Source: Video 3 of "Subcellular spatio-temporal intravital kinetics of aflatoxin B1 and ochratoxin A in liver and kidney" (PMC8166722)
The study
The authors use two-photon microscopy in anaesthetised mice to follow two blue auto-fluorescent mycotoxins, ochratoxin A (OTA) and aflatoxin B1, in the intact liver and kidney after injection into the tail vein.

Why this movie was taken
It is one of two liver recordings with OTA, at different doses; from the file order this is the higher dose, an intravenous bolus of 20 mg/kg body weight (the other is 10 mg/kg; the frames do not print the dose). Red is TMRE, a vital dye for mitochondrial membrane potential, used to show tissue morphology. Blue is the channel for OTA auto-fluorescence; tissue auto-fluorescence is also recorded, and imaging began a few seconds before injection. The compartments the authors measure are the blood sinusoids, the cytoplasm and nuclei of hepatocytes, and the bile canaliculi. Single panel; the printed clock runs from 0.0 to 146.5 min. Scale bar 50 µm.

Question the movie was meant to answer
How does the blue signal in each liver compartment change over time after this dose of OTA, if at all?

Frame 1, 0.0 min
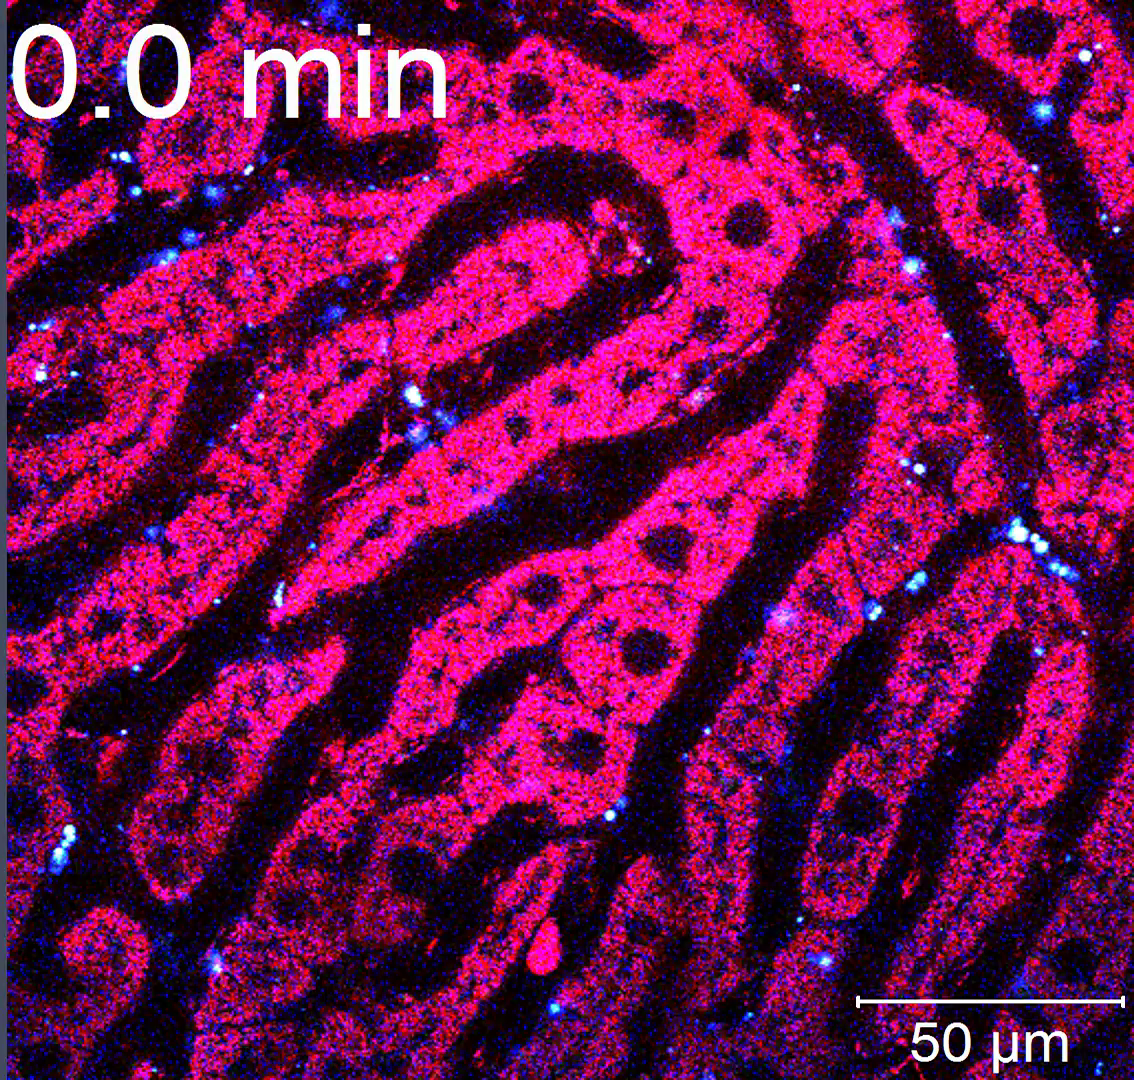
Plates of hepatocytes in a living mouse liver are working between blood sinusoids, the arrangement that lets each cell take solutes from blood on one face and secrete into bile on another. The hepatocytes are energised: TMRE, drawn in by mitochondrial membrane potential, fills their cytoplasm with dense granular signal and leaves the round nuclei as dark holes. The sinusoids are the dark branching channels between plates. Bile canaliculi should run between neighbouring hepatocytes; a few thin dark lines mark cell borders, but no canaliculus stands out yet.

The experiment will ask where OTA goes after an intravenous bolus. From other work, OTA binds plasma albumin tightly, which slows its release from blood, while hepatocyte uptake carriers and canalicular export pumps can move it toward bile.

This looks like the state before OTA arrives, since the sinusoids and nuclei carry only sparse blue-channel noise. The cytoplasm already has some blue signal mixed with TMRE, probably NAD(P)H auto-fluorescence, so OTA entry must be judged as a rise above it. Bright puncta along the sinusoid walls are also there at baseline; they are probably retinoid droplets in stellate cells, though lysosomal pigment in Kupffer cells could contribute.

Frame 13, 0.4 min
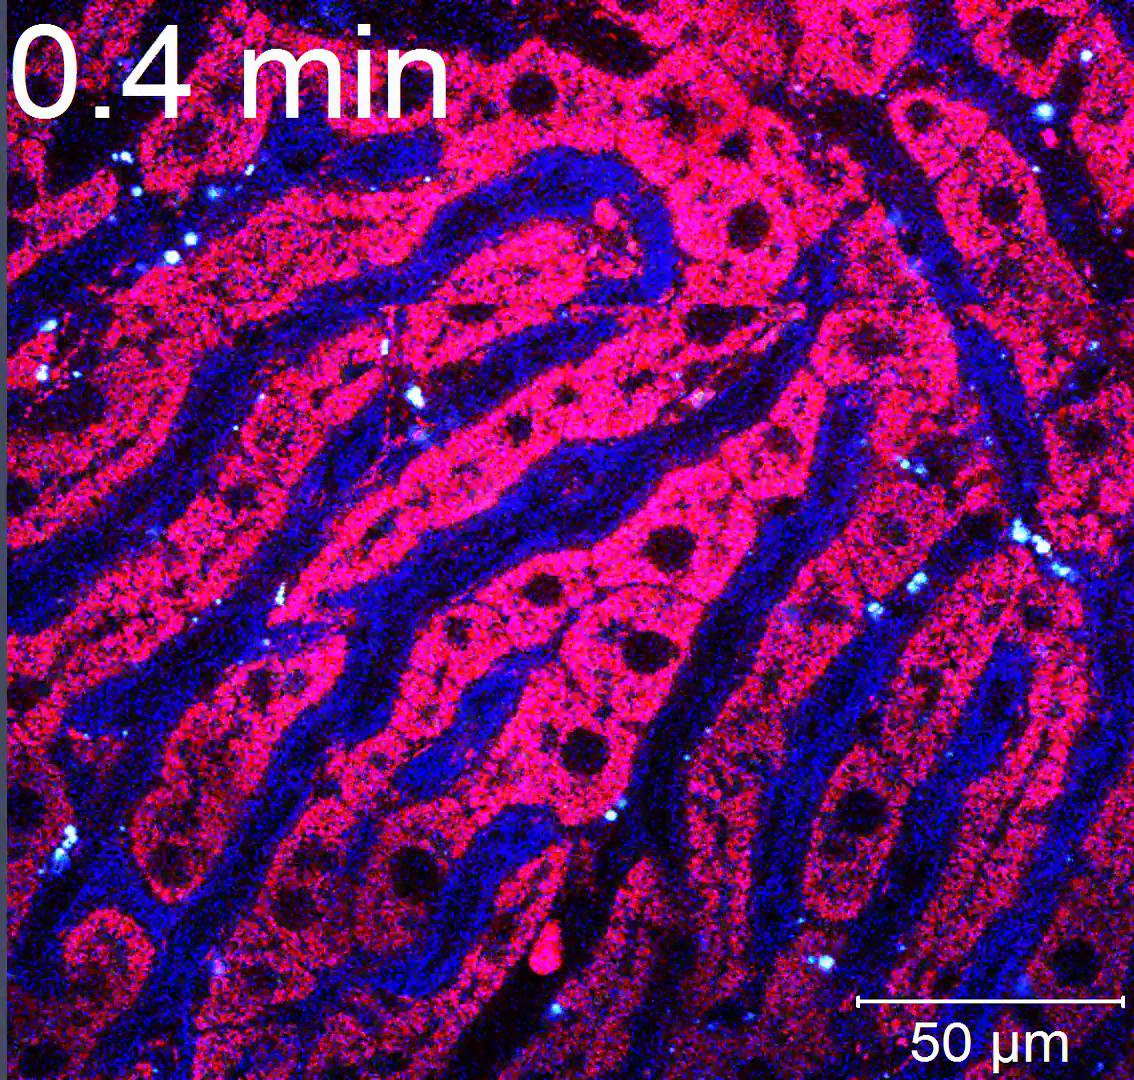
The OTA bolus has just reached this part of the liver and is still in the blood. The sinusoids stayed at baseline until about 0.3 min, then most filled with OTA signal within seconds, as expected when a tail-vein dose passes through the heart and arrives with the blood.

Filling is uneven: most channels are bright, but a few stretches, including one lower sinusoid between two plates, remain nearly dark. Those segments probably receive blood by longer or slower routes, since neighbouring sinusoids can differ in flow. Fine dark grain within the filled channels is probably red cells excluding OTA that is dissolved in plasma or bound to albumin.

Hepatocyte cytoplasm shows no clear rise above its earlier blue signal, nuclei stay dark and no canaliculi stand out, so uptake is not yet detectable. TMRE still fills the hepatocytes, so there is no sign of mitochondrial depolarisation. The wall-associated puncta persist, consistent with a source that predates OTA.

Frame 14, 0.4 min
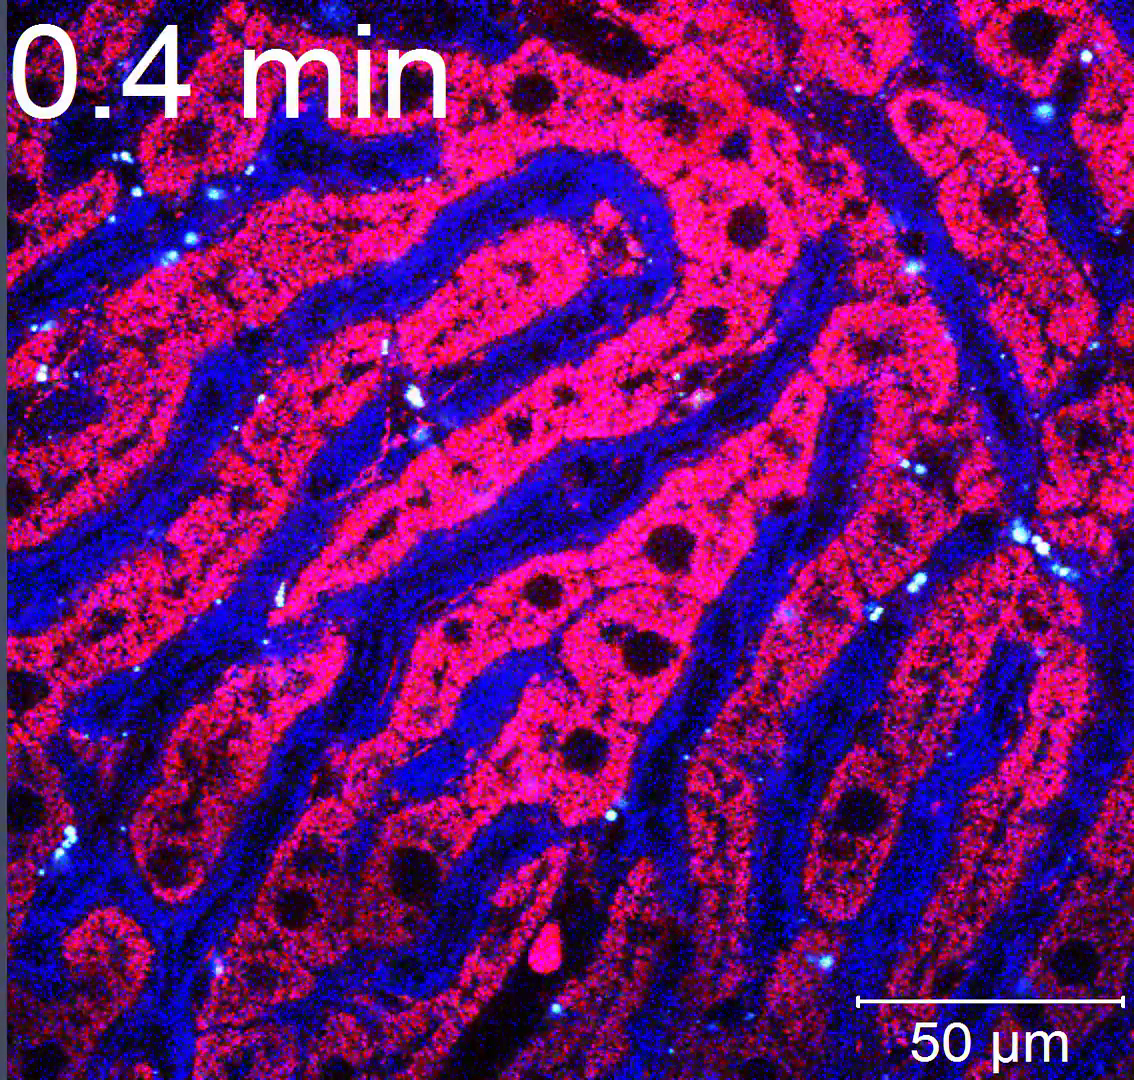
OTA is still filling the blood space, and the slower sinusoids are now catching up. Within seconds, channels that were dim or dark, including the long one running between plates in the centre and those near the upper right, have gained OTA signal. This supports the idea that they were receiving blood later rather than being closed. One lower stretch remains nearly dark, beside a compact TMRE-bright body that has stayed in place. That body could be a lodged blood cell or a Kupffer cell slowing flow, but the frames cannot show this.

Many filled sinusoids now have dark, streaky cores with stronger signal along their margins. Red cells probably crowd the centre and exclude OTA, leaving an OTA-rich plasma layer at the wall. OTA passing through endothelial fenestrae into the space of Disse could add to that margin.

Hepatocyte cytoplasm shows no clear rise, nuclei stay dark and no canaliculi stand out, so delivery still precedes detectable uptake.

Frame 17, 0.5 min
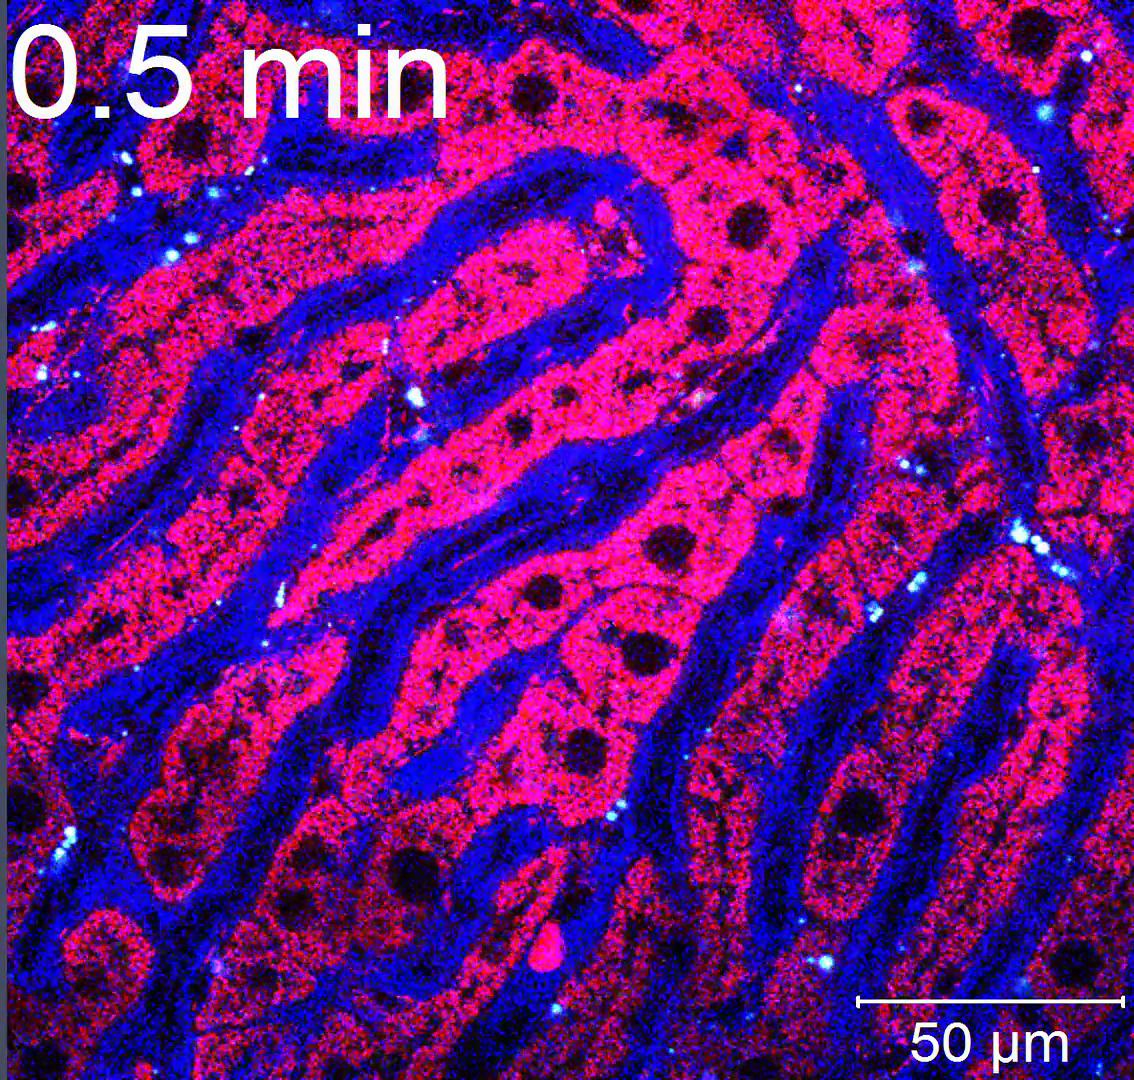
Blood delivery is nearly complete and hepatocyte uptake is already beginning. The last poorly filled sinusoids now receive OTA: the lower stretch beside the compact TMRE-bright body stayed largely dark until the end of this interval and then filled, and a dark channel near the upper edge has also gained OTA. The TMRE-bright body has not moved, so it did not seal its sinusoid; slow or late inflow explains the delay better than lasting blockage.

Hepatocyte cytoplasm is now about 10% above its pre-injection signal, only some ten seconds after OTA arrived. The rise is similar close to a sinusoid and 9-14 µm away from one, and the nuclei hardly change, so light spilling over from the bright blood is an unlikely cause. Uptake carriers on the sinusoidal membrane probably admit the small unbound fraction of OTA as soon as plasma reaches them.

In sinusoids that filled earlier, the dark cores shift within seconds, as expected if red cells stream through OTA-bearing plasma. A few short TMRE-positive streaks are probably moving platelets or leukocytes smeared by the scan. No canaliculi stand out yet.

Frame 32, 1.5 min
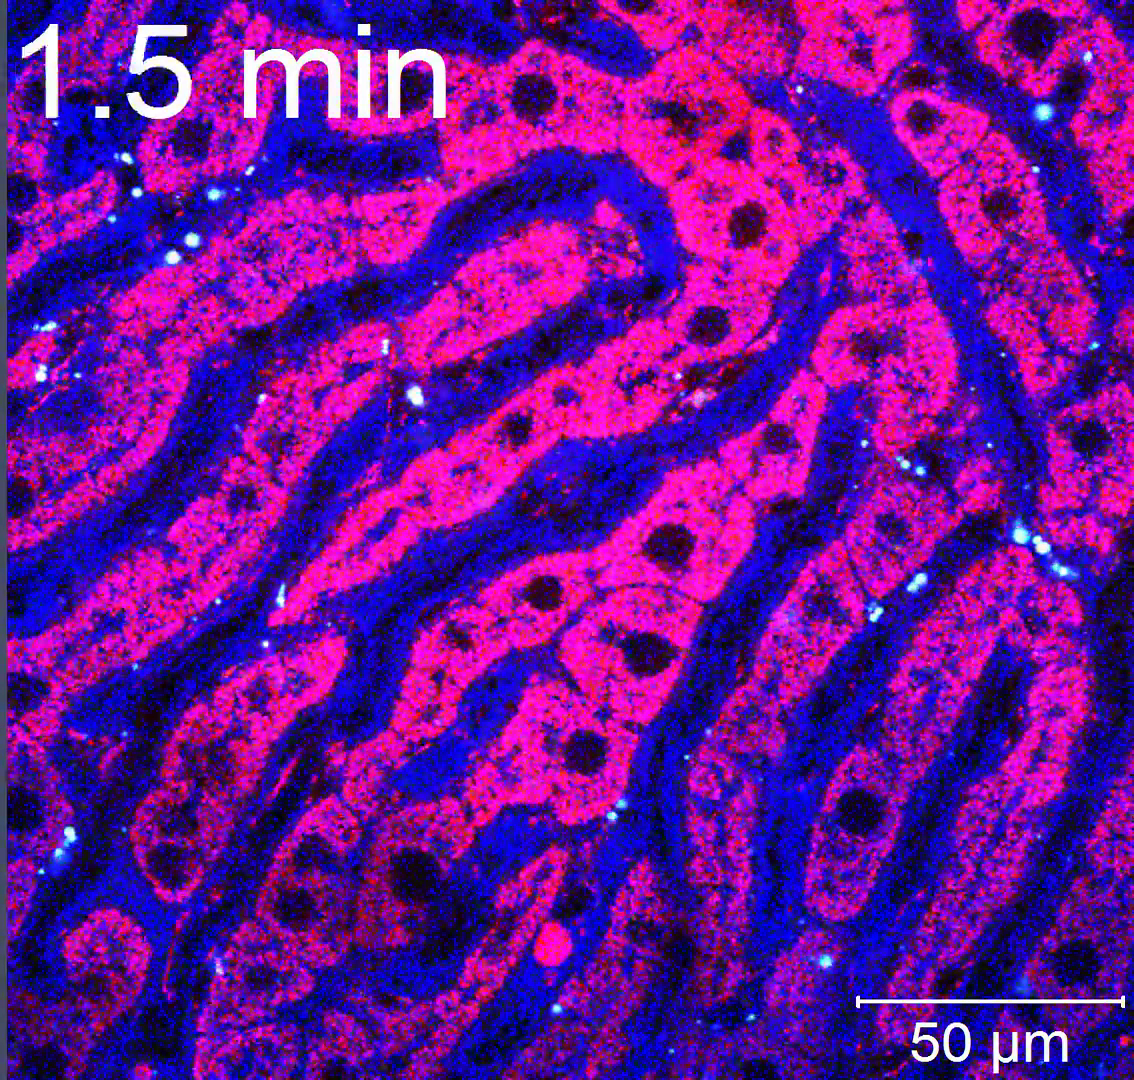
Hepatocytes now load OTA quickly. Between 0.5 and 1.5 min, cytoplasmic signal climbs from about 10% to about 50% above its pre-injection level, most strongly in the plates at the lower right, and fills many of the dark gaps between TMRE-rich mitochondria. OTA is probably entering the cytosol through uptake carriers; organic anion-transporting polypeptides are the reported route [PMC9525345], although diffusion of unbound OTA could contribute. A brighter channel overall is unlikely, because sinusoidal signal does not rise in parallel. Increased NAD(P)H fluorescence is harder to exclude, but the timing favours OTA.

The nuclei also begin to gain signal, while staying the darkest part of each hepatocyte. Their rise follows the cytoplasm rather than the blood, so it is either OTA passing through nuclear pores or blur from loaded cytoplasm above and below.

Narrow sites along the middle of plates, which began dimmer than the cytoplasm, brighten faster than it and match it by the end of the interval, so secretion into canaliculi may be starting. The sinusoids remain loaded, with changing dark cores that fit passing red cells. TMRE is retained, arguing against early mitochondrial depolarisation.

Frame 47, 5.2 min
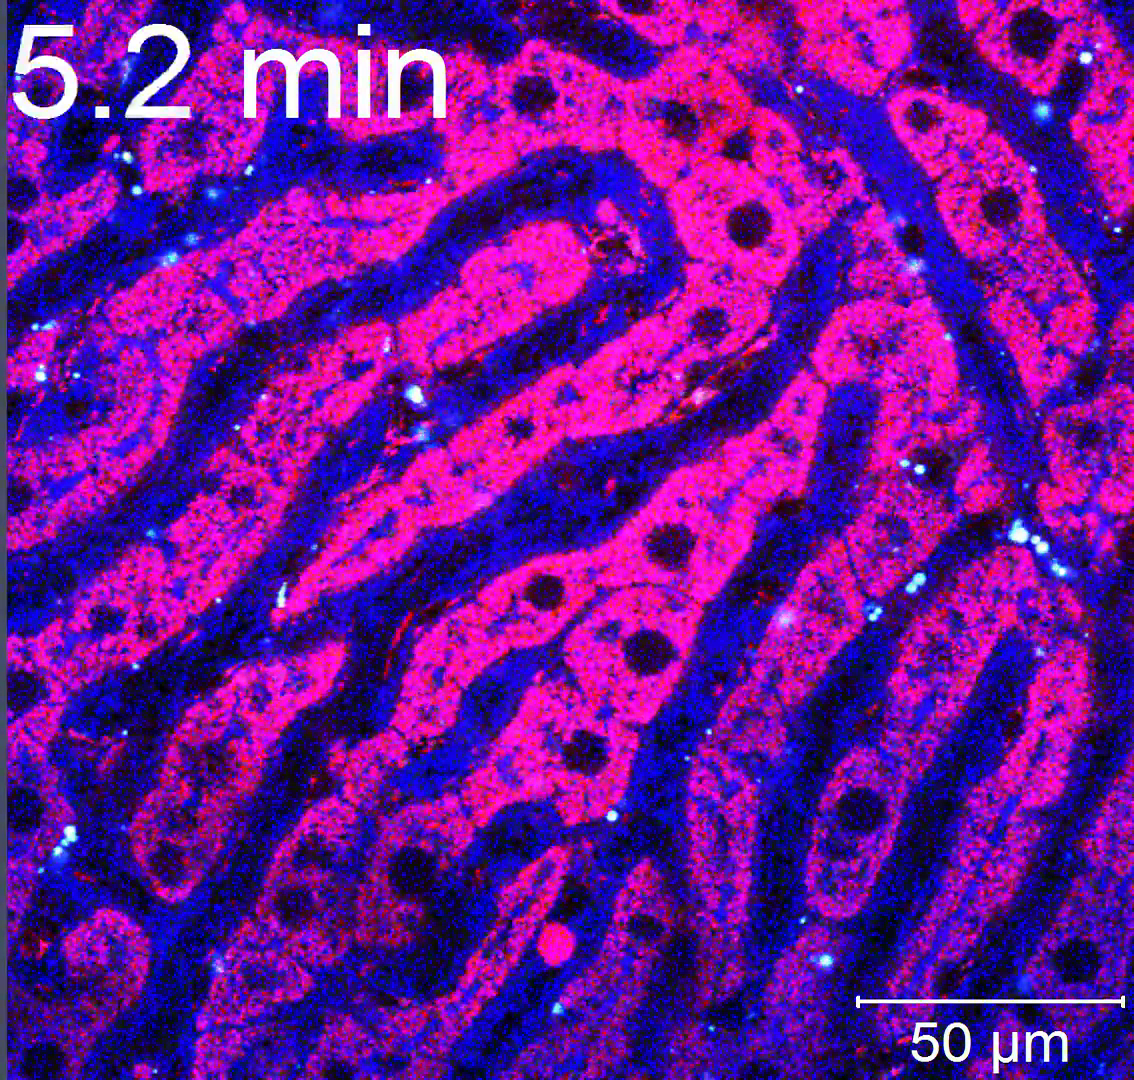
Hepatocytes begin exporting OTA into bile. From about 2 min, thin lines within the plates become brighter than the cytoplasm beside them, and by 5.2 min they exceed it by roughly 15%. Single views are too noisy to show this well, but averaging successive views brings out short lines and forks lying between hepatocytes, where nothing bright stood before injection. Canalicular pumps would produce this; other work names MRP2 and BCRP for OTA [PMC9525345].

Hepatocyte cytoplasm rises a little further, then levels at about 60% above its pre-injection signal by about 2.5 min, so export and efflux now roughly balance uptake. The nuclei rise to nearly twice their low starting signal but remain much dimmer than cytoplasm, and part of that gain may be blur from cytoplasm around them.

The sinusoids are past their first peak: signal falls modestly, mostly by about 2.2 min, then holds. The early drop probably reflects the bolus mixing through the circulation and entering tissues, while albumin binding would explain how much stays in blood. The short sinusoid segments between the central plates stay more evenly filled, probably with fewer red cells. TMRE is retained, giving no sign of mitochondrial depolarisation.

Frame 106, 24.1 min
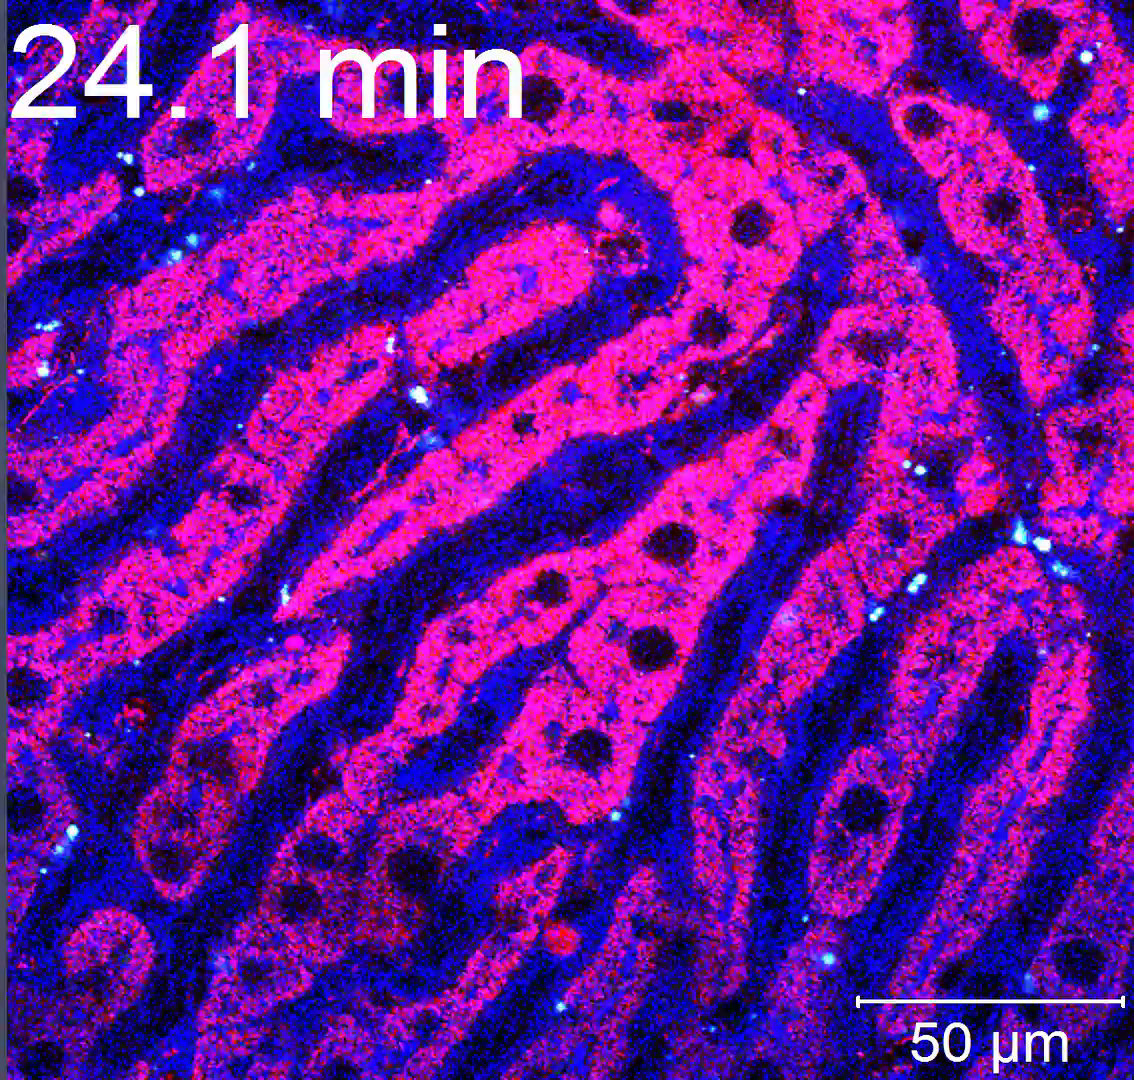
OTA becomes concentrated in bile canaliculi while blood and hepatocytes settle to steady levels. The thin lines within the plates brighten until about 12 min, reaching at least a quarter above the cytoplasm beside them, and then hold; near-saturation of the display means the true contrast may be larger. Some are forked or star-shaped, as canaliculi are where several hepatocytes meet. The focal plane is steady over this time, so refocusing does not explain the rise. The plateau suggests that bile flow carries OTA away about as fast as cells secrete it.

Cytoplasm and nuclei stay level, with the nuclei much dimmer. The sinusoids stay loaded without a steady fall, as expected of albumin-bound OTA that keeps recirculating. The short sinusoid between the central plates alternates between evenly bright and dark-cored, so red cells do enter it.

Hepatocytes retain TMRE. Their separate auto-fluorescence signal starts to creep up, by about a fifth. The compact TMRE-bright body, drawn out like a drop when OTA arrived, has rounded up; it stays in place but becomes smaller and dimmer, as an adherent cell losing dye would.

